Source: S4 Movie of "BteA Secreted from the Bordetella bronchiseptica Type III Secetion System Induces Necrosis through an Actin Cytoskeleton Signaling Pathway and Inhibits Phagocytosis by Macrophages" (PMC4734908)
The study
The authors infect cultured mammalian cells with B. bronchiseptica strains, film or stain them, and test what BteA, a protein the bacteria deliver into the host cell, does to the cells and which host pathways are involved.

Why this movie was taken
It tests the part played by Rac1, a Rho family small GTPase linked to the actin cytoskeleton. One representative L2 cell (rat lung epithelial line) is infected with wild-type bacteria in the presence of NSC23766, a Rac1 inhibitor (frame label "WT + NSC23766"). In the live-imaging protocol the cells express EGFP from pEGFP-C1 to show cell shape (shown here in grey), and bacteria are added at a multiplicity of infection of 1000 without centrifugation; no marker for the bacteria is described. Single panel, spinning-disk confocal, 37°C. One frame per minute; the printed clock gives time after infection, from 5 to 79 min. Scale bar 10 µm.

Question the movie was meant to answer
With Rac1 inhibited, does the shape of the infected cell change over time, and if so how, where and when?

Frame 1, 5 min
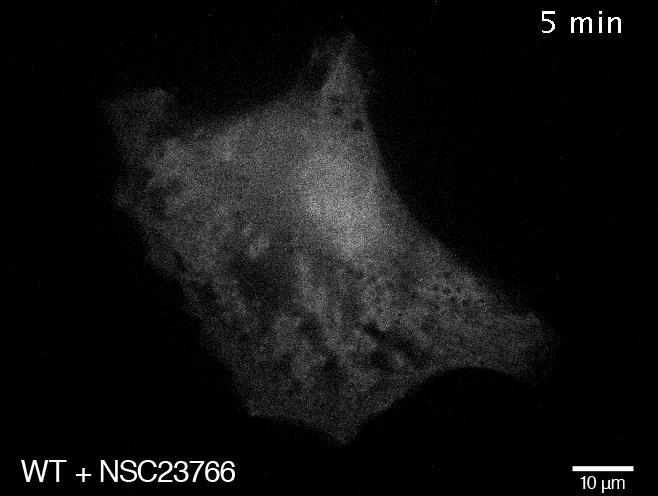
A single L2 lung epithelial cell is still widely spread and firmly anchored five minutes after wild-type *B. bronchiseptica* were added. It spans roughly 70 µm, with broad extensions at its corners. Smoothly concave margins run between some of them, as expected when cortical actomyosin pulls between adhesion sites. Free EGFP fills the cytosol and ends at a continuous cell edge, with no sign of leakage or blebbing. The brightest region is probably the nucleus, which free EGFP can enter, or simply the thickest part of the cell. Small round dark spots are probably vesicles or other organelles that exclude EGFP, while the larger dark patches may be organelle-rich or thin areas.

In such a cell, Rac1-GTP normally drives branched actin assembly and lamellipodia, balanced against Rho-driven contraction. NSC23766 blocks Rac1 activation by certain exchange factors, such as Tiam1 and Trio. The bacteria, unlabelled here, must contact the cell before their type III secretion system can inject BteA, which is known from other work to be cytotoxic. The experiment asks whether the infected cell changes shape when Rac1 activation is blocked. This frame is the baseline: one time point cannot show whether the edges are moving or whether any BteA has been delivered.

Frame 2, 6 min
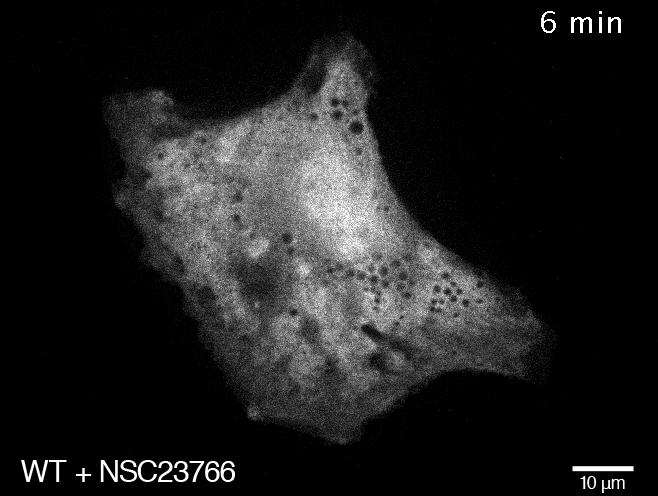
The cell keeps its spread, anchored shape from 5 to 6 min. Its corner extensions hold their positions and the concave margins between them have not moved measurably, so neither contraction nor collapse has begun. EGFP looks brighter throughout, too fast and too uniform for new protein synthesis; a shift in focus or exposure is more likely. That also explains the thin margins now showing around the upper extension, so they are not good evidence of protrusion.

The round EGFP-excluding bodies, about 1–2 µm across, now stand out in clusters beside the bright central region and toward the right-hand extension. Some were already visible at 5 min, so they are probably pre-existing lipid droplets or vesicles rather than vacuoles induced by infection. They largely stop at the border of that smooth bright region, which modestly favours its being the nucleus. With no marker for bacteria or BteA, an unchanged outline cannot tell us whether injection has started.

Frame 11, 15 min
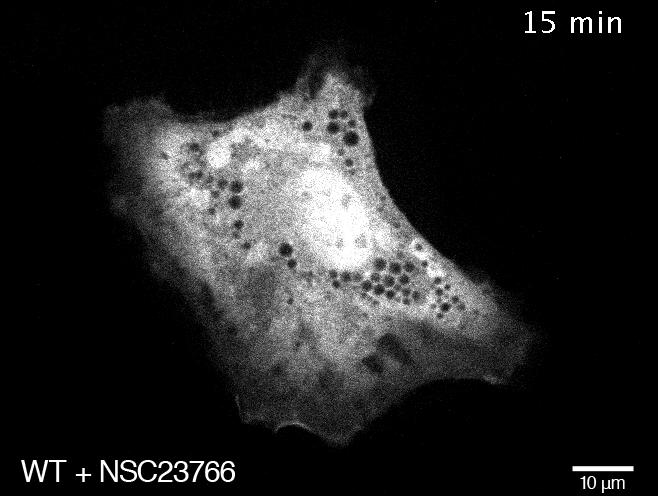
The cell stays spread and anchored from 6 to 15 min; its adhesions hold against whatever tension it carries, and contraction has not begun. The upper-left corner, lower tip and right-hand extension stay within about 1 µm of their starting places. Only the upper extension draws back, by 2–3 µm, and thin bright rims along the lower margin could be slightly retracted or folded edge.

From about 11 min EGFP brightens in the cell body, and at 13 and 15 min it dims in the lower and right-hand lamella. That dimming reverses at 14 min before returning, which is too fast for cytoplasm to flow in and out. A rising focal plane explains it better than cytoplasm gathering at the centre, and also sharpens the round bodies and makes them look larger.

That focus shows the brightest region as an oval of about 12 by 18 µm containing several small dark spots, bordered by round bodies. This is probably the nucleus with its nucleoli: in other L2 cells of this study EGFP is brighter in spotted nuclei of the same kind. The smooth, dimmer area beside it is more likely organelle-poor cytoplasm, though a second nucleus out of focus is possible. BteA delivery is not shown.

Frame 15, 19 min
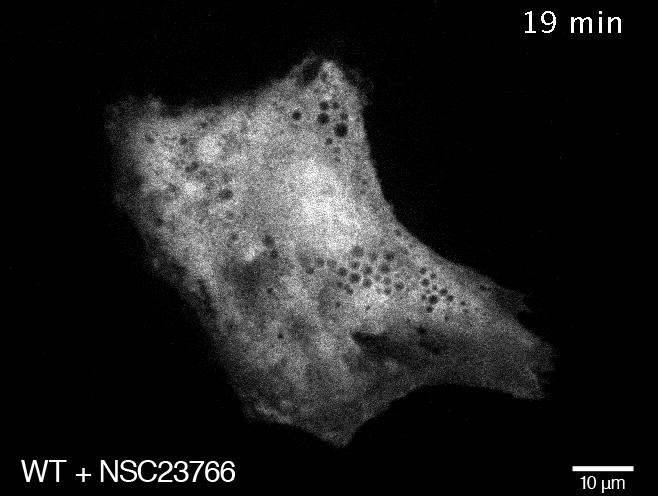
The cell starts to reorganise within a still anchored outline: its body shifts one way while its right-hand end protrudes the other. The upper-left corner and lower tip hold their places. From 17 to 19 min, the round EGFP-excluding bodies and bright nuclear region shift together by about 1.5–3 µm, away from the right-hand extension. This looks like bulk movement of the cell body within a tethered outline, probably from uneven actomyosin tension, rather than transport of single vesicles.

The right-hand extension becomes ragged and finger-tipped. Its broad end reaches 2–3 µm farther by 19 min, and its lower corner about 5 µm. EGFP falls at the centre, recovers in the thin lamella and the round bodies blur, so the focal plane has dropped and could reveal thin edge that was already there. Yet the lower corner now lies 3–4 µm beyond the edge seen at 6 min, when the lamella was about as bright, so focus alone does not explain it. The cell is probably protruding there, through residual Rac activity, Cdc42 or other actin pathways. The central fall in EGFP fits that focal drop better than leakage, although leakage is not excluded, and BteA delivery remains unshown.

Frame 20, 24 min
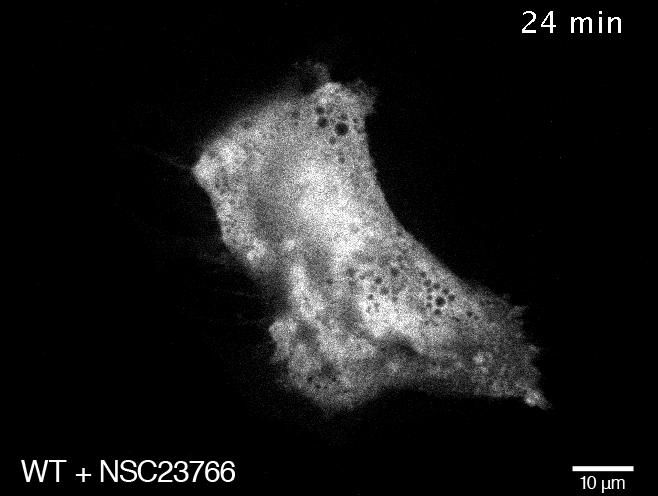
The cell now clearly contracts, and does so asymmetrically: the left flank releases while the right-hand end first protrudes and then holds. The upper-left corner begins withdrawing around 21 min, moves fastest by 22 min and ends roughly 15 µm inward. The lower tip follows later, by about 5 µm. Faint strands left across the vacated area look like retraction fibres, still tethered to old adhesions, so focal drift cannot explain this.

The right-hand lamella pushes its lower corner out by a further 5–6 µm up to 22 min, with a bright, probably folded or ruffling rim. It then pulls back about 3 µm and its end becomes spiky, as edge retracts between remaining adhesions. The left flank thus gives way while the opposite end is still extending.

Probably actomyosin tension outlasts weakening adhesions on the left. The left dark patch enlarges, then opens into a deep notch by 24 min, favouring a thinning EGFP-poor region over a nucleus. EGFP brightens in the gathered cytoplasm, consistent with thickening, and shows no obvious leakage.

Rac1 inhibitor has therefore not prevented shape change here. BteA may drive it, but this movie alone cannot exclude the drug or other bacterial factors.

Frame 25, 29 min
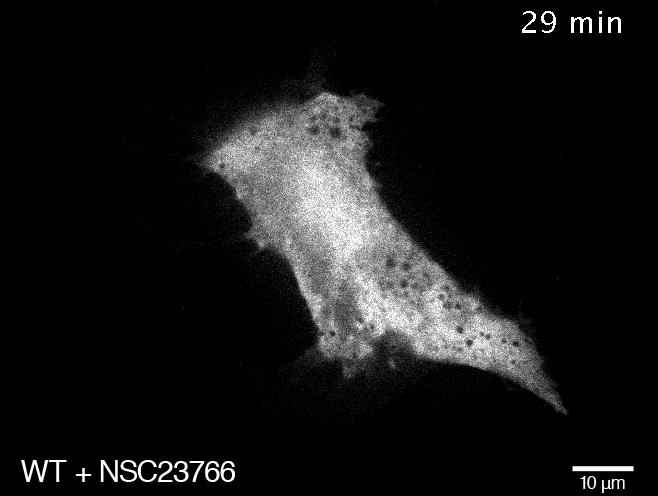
The cell keeps contracting, now mainly at its lower-left side, and becomes a narrower band strung between the upper end and the right-hand tip. The lower-left lobe withdraws by about 7 µm, mostly by 27 min. The ragged notch above it smooths into a concave arc between two remaining anchor points, as expected when cortical actomyosin tension acts between surviving adhesions. The upper-left corner moves only 1–3 µm, so retraction there has slowed. An EGFP-poor pocket in the lower margin opens outward, probably another thinned area giving way.

The right-hand extension loses its broad, spiky end and tapers to a point. EGFP brightens and round bodies appear farther along it, suggesting that displaced cytoplasm is thickening it, although focus may contribute. Its tip reaches about 3 µm farther by 29 min, back to about where the lamella had extended at 22 min. Cytoplasm refilling a tip that stayed attached therefore seems likelier than fresh protrusion, though stretching is possible. Cytosolic EGFP remains contained, so this is still contraction without evident membrane rupture.

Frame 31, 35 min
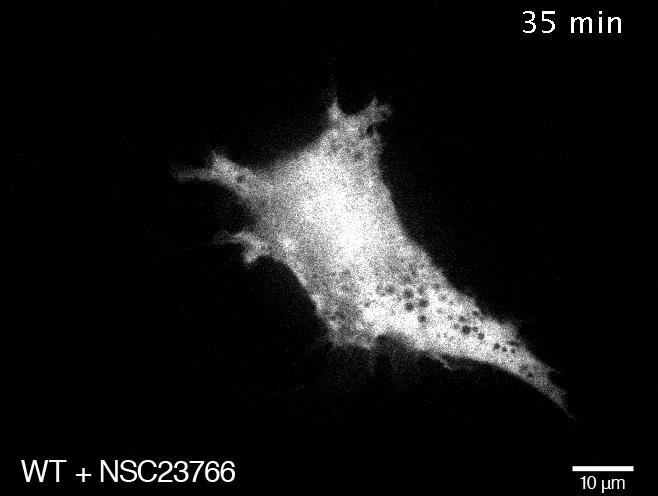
The cell draws its body in between a few remaining anchors, so its band-like shape becomes a many-armed one. Its upper-left edge sinks inward by up to about 10 µm, with the curve clear by 32 min, and the flank below hollows too. The upper end splits into two prongs. Probably actomyosin tension pulls in unattached edge while adhesions hold the tips, as in the arborized shapes known from cells whose Rac- or Rho-controlled cytoskeleton is disturbed.

The two left arms are not just remnants: their forked tips reach roughly 3–4 µm farther out. They may be protruding without Rac1-driven lamellipodia, or cytoplasm may be refilling old retraction fibres; a lower focus could also reveal them. Fine fibres below the lower margin mark adhesions the cell has left behind.

Round bodies crowd toward the right-hand extension, whose tip barely moves. The body brightens, consistent with thickening, and EGFP stays contained, so cytoskeletal collapse still precedes any visible lysis.

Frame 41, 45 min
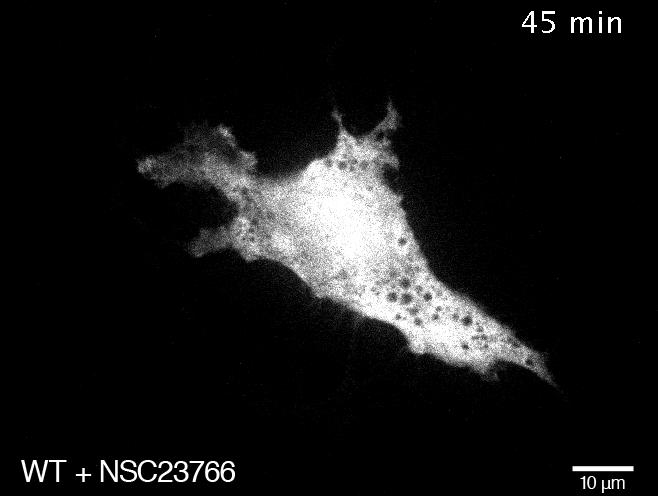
The cell now combines protrusion at its left end with contraction elsewhere. The upper-left arm spreads step by step into a thin, ragged fan, its tip advancing about 5–6 µm, while the lower-left arm lengthens by about 5 µm. This steady broadening favours true protrusion over the focus shift I considered at 35 min, though both arms may be re-covering old adhesion sites. Such a lamella is surprising with NSC23766. Rac may be only partly blocked, since the drug spares some exchange factors; Cdc42-driven actin or cytoplasm pushed out by contraction could also contribute.

Meanwhile, the lower lobe withdraws by about 7 µm, leaving retraction fibres, and the upper prongs thin as the edge between them sinks. The long-held right-hand tip also begins to yield, drawing back about 5 µm, fastest after 43 min. The cell body barely moves, so this is remodelling rather than clear migration. EGFP stays contained, so the cell shows no visible lysis and can still extend its edge.

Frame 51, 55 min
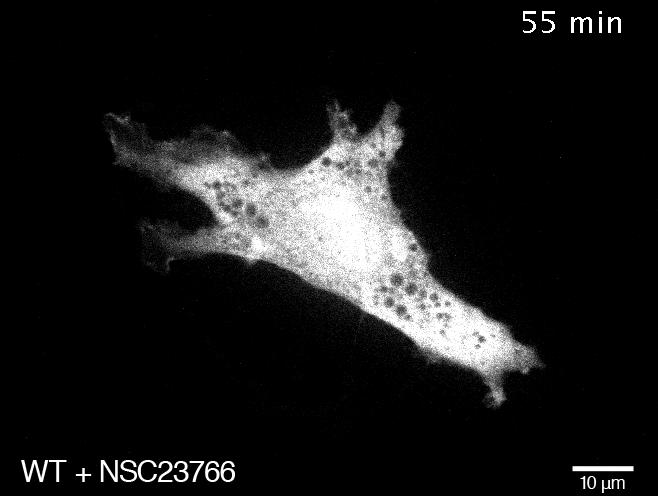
The cell now extends more than it contracts, remodelling its ends while the body stays put. The upper-left arm lengthens by about 10 µm and the lower-left by about 7 µm, both ending in thin, ragged sheets. This sustained advance supports true protrusion, whether from residual Rac activity, other actin pathways or cytoplasmic pressure. Between the arms, the margin stays concave, as expected under tension.

The right-hand tip retracts another 3–4 µm and blunts, but the cell sends out a short process beside it, clear by 46 min. That end is therefore being rebuilt rather than simply released, as I implied at 45 min. The lower margin straightens as its scallops smooth out, and the upper prongs, one of them shortened by about 3 µm until 51 min, thicken again.

Round bodies become prominent at the base of the left arms and sparser near the right tip. Cytoplasmic flow or transport could redistribute them, though focus or swelling may contribute. EGFP remains contained. Without controls, persistent extension cannot be credited to Rac1 inhibition.

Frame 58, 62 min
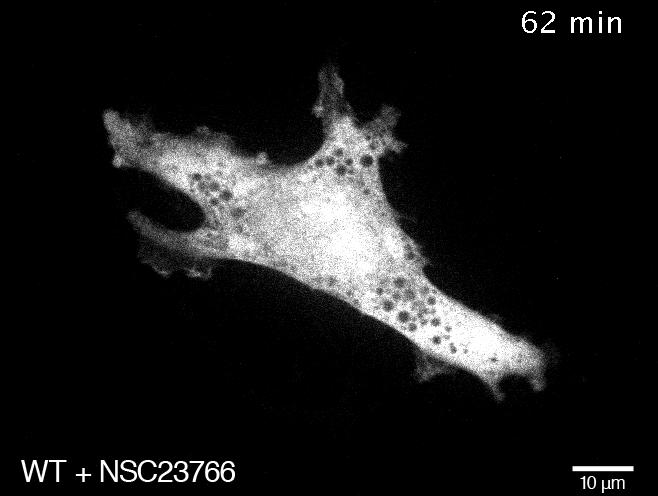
The cell shifts its extension to new sites: the left arms slow while other ends protrude. The left prong of the upper end pushes out about 6 µm, mostly between 56 and 59 min, as a thin sheet with ragged sides. Its neighbour shortens slightly and branches sideways. The upper-left arm's tip stalls but brightens behind it, suggesting that cytoplasm fills the earlier lamella. The lower-left arm gains only about 2 µm, but widens along its lower edge into a scalloped, probably ruffling fringe. Residual Rac activity or other actin pathways could drive these thin sheets.

At the right end, the cell holds its length, adds a second short process and extends a small flap from its lower margin after 60 min.

Round bodies near the left arms, and the cleft between those arms, move about 2–3 µm outward, so cytoplasm follows that advance; the brightest central region shifts less. Larger-looking bodies also gather below the upper prongs, perhaps through flow or swelling. EGFP remains contained, so over an hour after infection the cell still remodels without visible lysis.

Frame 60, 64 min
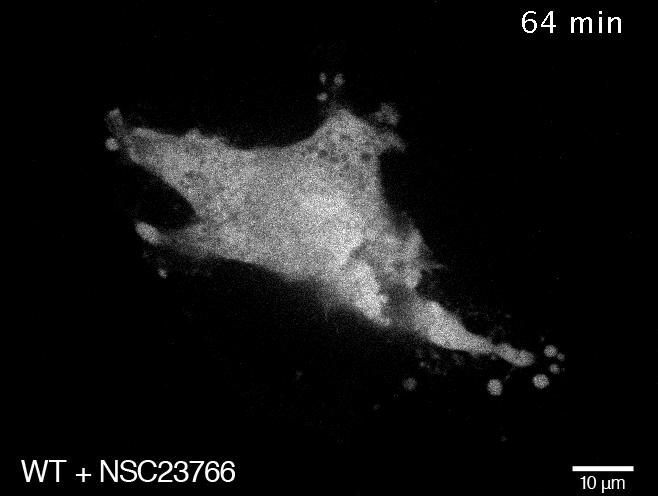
The cell abruptly loses the structure that held its arms out, ending the steady remodelling. By 63 min its thin extensions shrink into beaded strands, and by 64 min rounded fragments about 1–3 µm across lie beyond the upper and right-hand ends. The right arm narrows to roughly half its width more than it shortens, and its tip beads. This resembles membrane pearling, in which tension pinches tubes whose actin support has failed. The fragments still hold EGFP, so they appear at least partly sealed.

At the arm's base, the round bodies smear at 63 min, probably because the cytoplasm moves during the exposure. By 64 min a dim, jagged gap nearly separates arm from body, where those bodies had clustered. The bodies elsewhere fade and the lower margin blurs, perhaps as the cell body swells or rises.

EGFP drops by about a sixth in each of these two minutes, after an hour without any such loss. Partial leakage is now plausible, though dilution by swelling or a focus change could contribute; retained EGFP argues against complete lysis. This is probably the onset of death, despite NSC23766.

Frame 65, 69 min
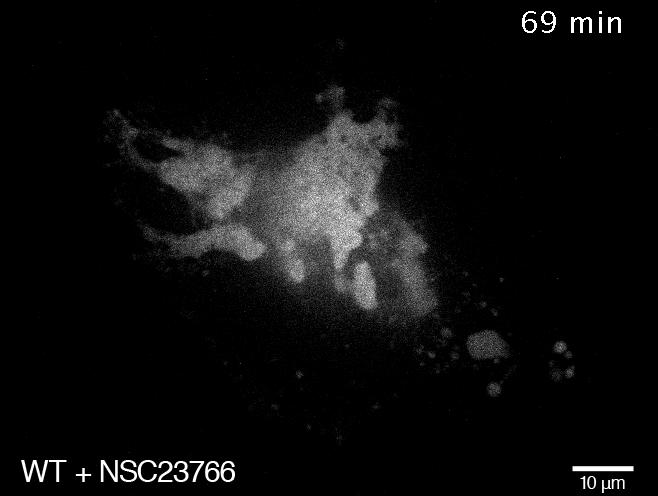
The dying cell now breaks up. The right arm draws most of its base back into a strip along the cell's flank by 65 min, then snaps at its thin neck by 66 min. The break falls farther out than the gap I pointed to at 64 min. The stranded piece shortens and rounds to about 7 µm, as a sealed, tension-driven fragment should, and still holds EGFP.

From 65–66 min, dim bands spread inward from the cell's left and lower sides. By 67 min they split the cytoplasm into islands: the two left arms, several lumps along the lower margin and a hazy central mass. The arm tips barely move, so this is not simple retraction. Probably the cell body is rounding up or swelling off the substrate, leaving adherent footprints in the focal plane; the haze between islands fits fluorescence from above. Swelling EGFP-free compartments are an alternative.

EGFP keeps fading, but the detached fragments fade too, so bleaching or focus may contribute alongside leakage.

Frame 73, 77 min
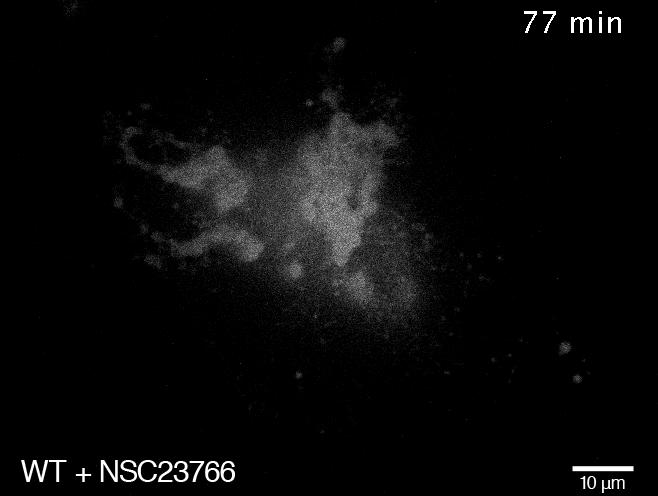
The cell is now largely a static, dying remnant, and most of this interval's change is over by 72 min. The roughly 7 µm piece cut from the right arm keeps its EGFP through 71 min with little loss, then vanishes within the next minute. A small bead near it had gone in the same way by 70 min, while two others nearby persist to 77 min. Such all-or-none losses suggest that sealed fragments burst one by one, although detachment is possible. By 72 min the flank strip fades into haze and the lower islands shrink, through leakage or lifting from the focal plane.

Afterwards the main islands hold their places while EGFP slowly declines, by under a tenth from 72 to 76 min. The brightest bead stays constant over those minutes, so bleaching contributes little and slow leakage or lifting is likelier. At 77 min the cell dims by a further 15%, but that bead dims too, so focus or exposure may share in this step. The left arms become frayed and beaded at their ends, with no renewed spreading. Fine branching threads below the cell at 73–76 min are probably remnants on the substrate, perhaps revealed by lower focus. Remaining EGFP argues against complete emptying, but shows no sign of recovery. Rac1 inhibitor thus has not prevented collapse here, though BteA's role needs controls.

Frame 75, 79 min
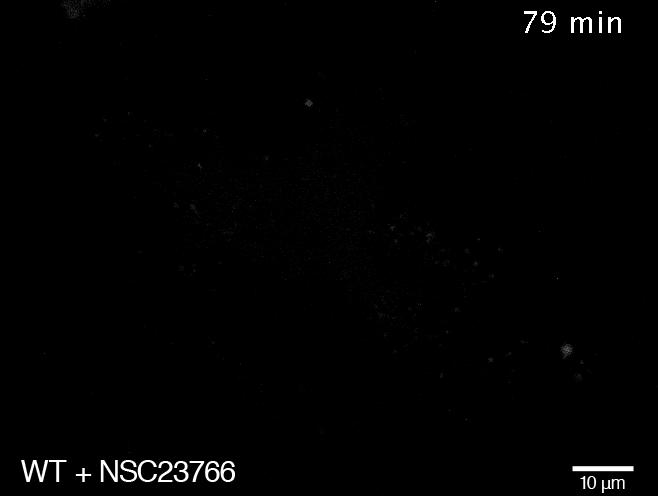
The cell loses almost all its remaining EGFP between 77 and 79 min, most likely because its plasma membrane finally fails and the soluble protein escapes. More than half goes in the first minute, and about 97% by the second. The central mass, the left arms and the haze between them fall by nearly the same fraction together, leaving only faint residue and specks over roughly the old footprint. Two small beads, one near the upper end and one beyond the former right arm, stay put and keep most of their EGFP. A second bead beyond that arm outlasts the first minute, then is almost gone at 79 min. Bleaching, focus or exposure therefore cannot explain the loss. Detachment of the body is possible, although residue persists where it lay.

This shared loss suggests the islands I described at 69 min were still connected rather than separately sealed, unlike the beads.

With NSC23766 present, the infected cell contracted from about 21 min, re-extended arms, collapsed near 63 min and probably lysed by 79 min. In the study's companion movies, one uninfected cell and one infected with BteA-deficient bacteria stay spread and keep EGFP for over 150 min, so BteA is probably needed for such a course. Whether Rac1 inhibition changed its timing needs more cells and drug-only controls.

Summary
An adherent epithelial cell keeps its shape by balancing actin-driven spreading and adhesion against actomyosin contraction; Rac1 normally promotes spreading. BteA, injected by bacteria, is known from other work to be cytotoxic; in HeLa cells it triggers calcium influx and membrane permeabilization (PMC11633230). This EGFP-filled L2 cell kept its outline until about 17 min. Its body then shifted 1.5–3 µm while the right-hand end protruded until 22 min. From 21 min its left flank withdrew, by roughly 15 µm at the upper-left corner by 24 min, leaving retraction fibres. By 35 min it was a many-armed band strung between surviving adhesions, probably because contraction outlasted weakening attachments. Between 35 and 62 min it remodelled: the left arms pushed out thin sheets while the lower lobe and right tip drew back. Around 63–64 min its thin processes beaded into rounded fragments and EGFP fell by about a third. The right arm snapped by 66 min, and the remaining cytoplasm split into islands in the focal plane. About 97% of the EGFP still present at 77 min vanished by 79 min while two small beads kept theirs, most likely through membrane failure, although detachment is possible.

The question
Yes, the infected cell changes shape despite the Rac1 inhibitor. The outline holds to about 17 min, extends briefly on the right, withdraws asymmetrically on the left from 21 to 24 min, and becomes arborized by 35–45 min. The left arms and upper end then re-extend until 62 min, before processes bead at 63–64 min, the cell breaks up by 69 min, and EGFP is largely lost at 79 min. The movie answers how, where and when clearly for this one cell. The companion movies, one cell each, help with cause. An uninfected cell and one infected with BteA-deficient bacteria stay spread for over 150 min. A wild-type-infected cell without drug holds its shape to about 80 min, contracts, re-extends arms, then beads, breaks up and loses EGFP by about 140 min. The sequence is thus similar with the inhibitor but begins about an hour earlier: Rac1 inhibition did not protect, and may have hastened contraction. With single cells, no drug-only or drug plus BteA-deficient control, and neither Rac1 activity nor BteA delivery measured, that difference could also be cell-to-cell variation, earlier injection or drug toxicity.

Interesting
1. The cell re-extends thin sheets for nearly 30 minutes after contracting, despite NSC23766. The wild-type-infected cell without drug also re-extends arms after contracting, so this is probably not a drug effect. Incomplete Rac blockade, Cdc42 or other actin pathways, or cytoplasmic pressure could drive it. I am fairly confident of the protrusion, not its cause. Imaging LifeAct with a Rac activity sensor, plus Cdc42, Arp2/3 or myosin II inhibitors, would separate these.

2. EGFP falls in two steps, from 63 min and again at 77–79 min, while small beads outlast the body. Limited permeability or swelling might precede final rupture, with beads sealed separately. Confidence is high that the last step is real loss from the cell, since nearby beads stay bright; it is low for the mechanism of the first, to which focus may contribute. Z-stacks with a membrane marker, propidium iodide and graded dextrans would test it.

3. Round EGFP-excluding bodies appear larger and redistribute before collapse. Similar bodies cluster beside the nucleus, and look larger and sharper at times, in uninfected and BteA-deficient-infected cells, so they are unlikely to be made by the infection. They may be lipid droplets or vesicles carried by flow. Confidence in enlargement is low, in redistribution moderate. BODIPY, endosomal and lysosomal markers with volume measurements would distinguish them.

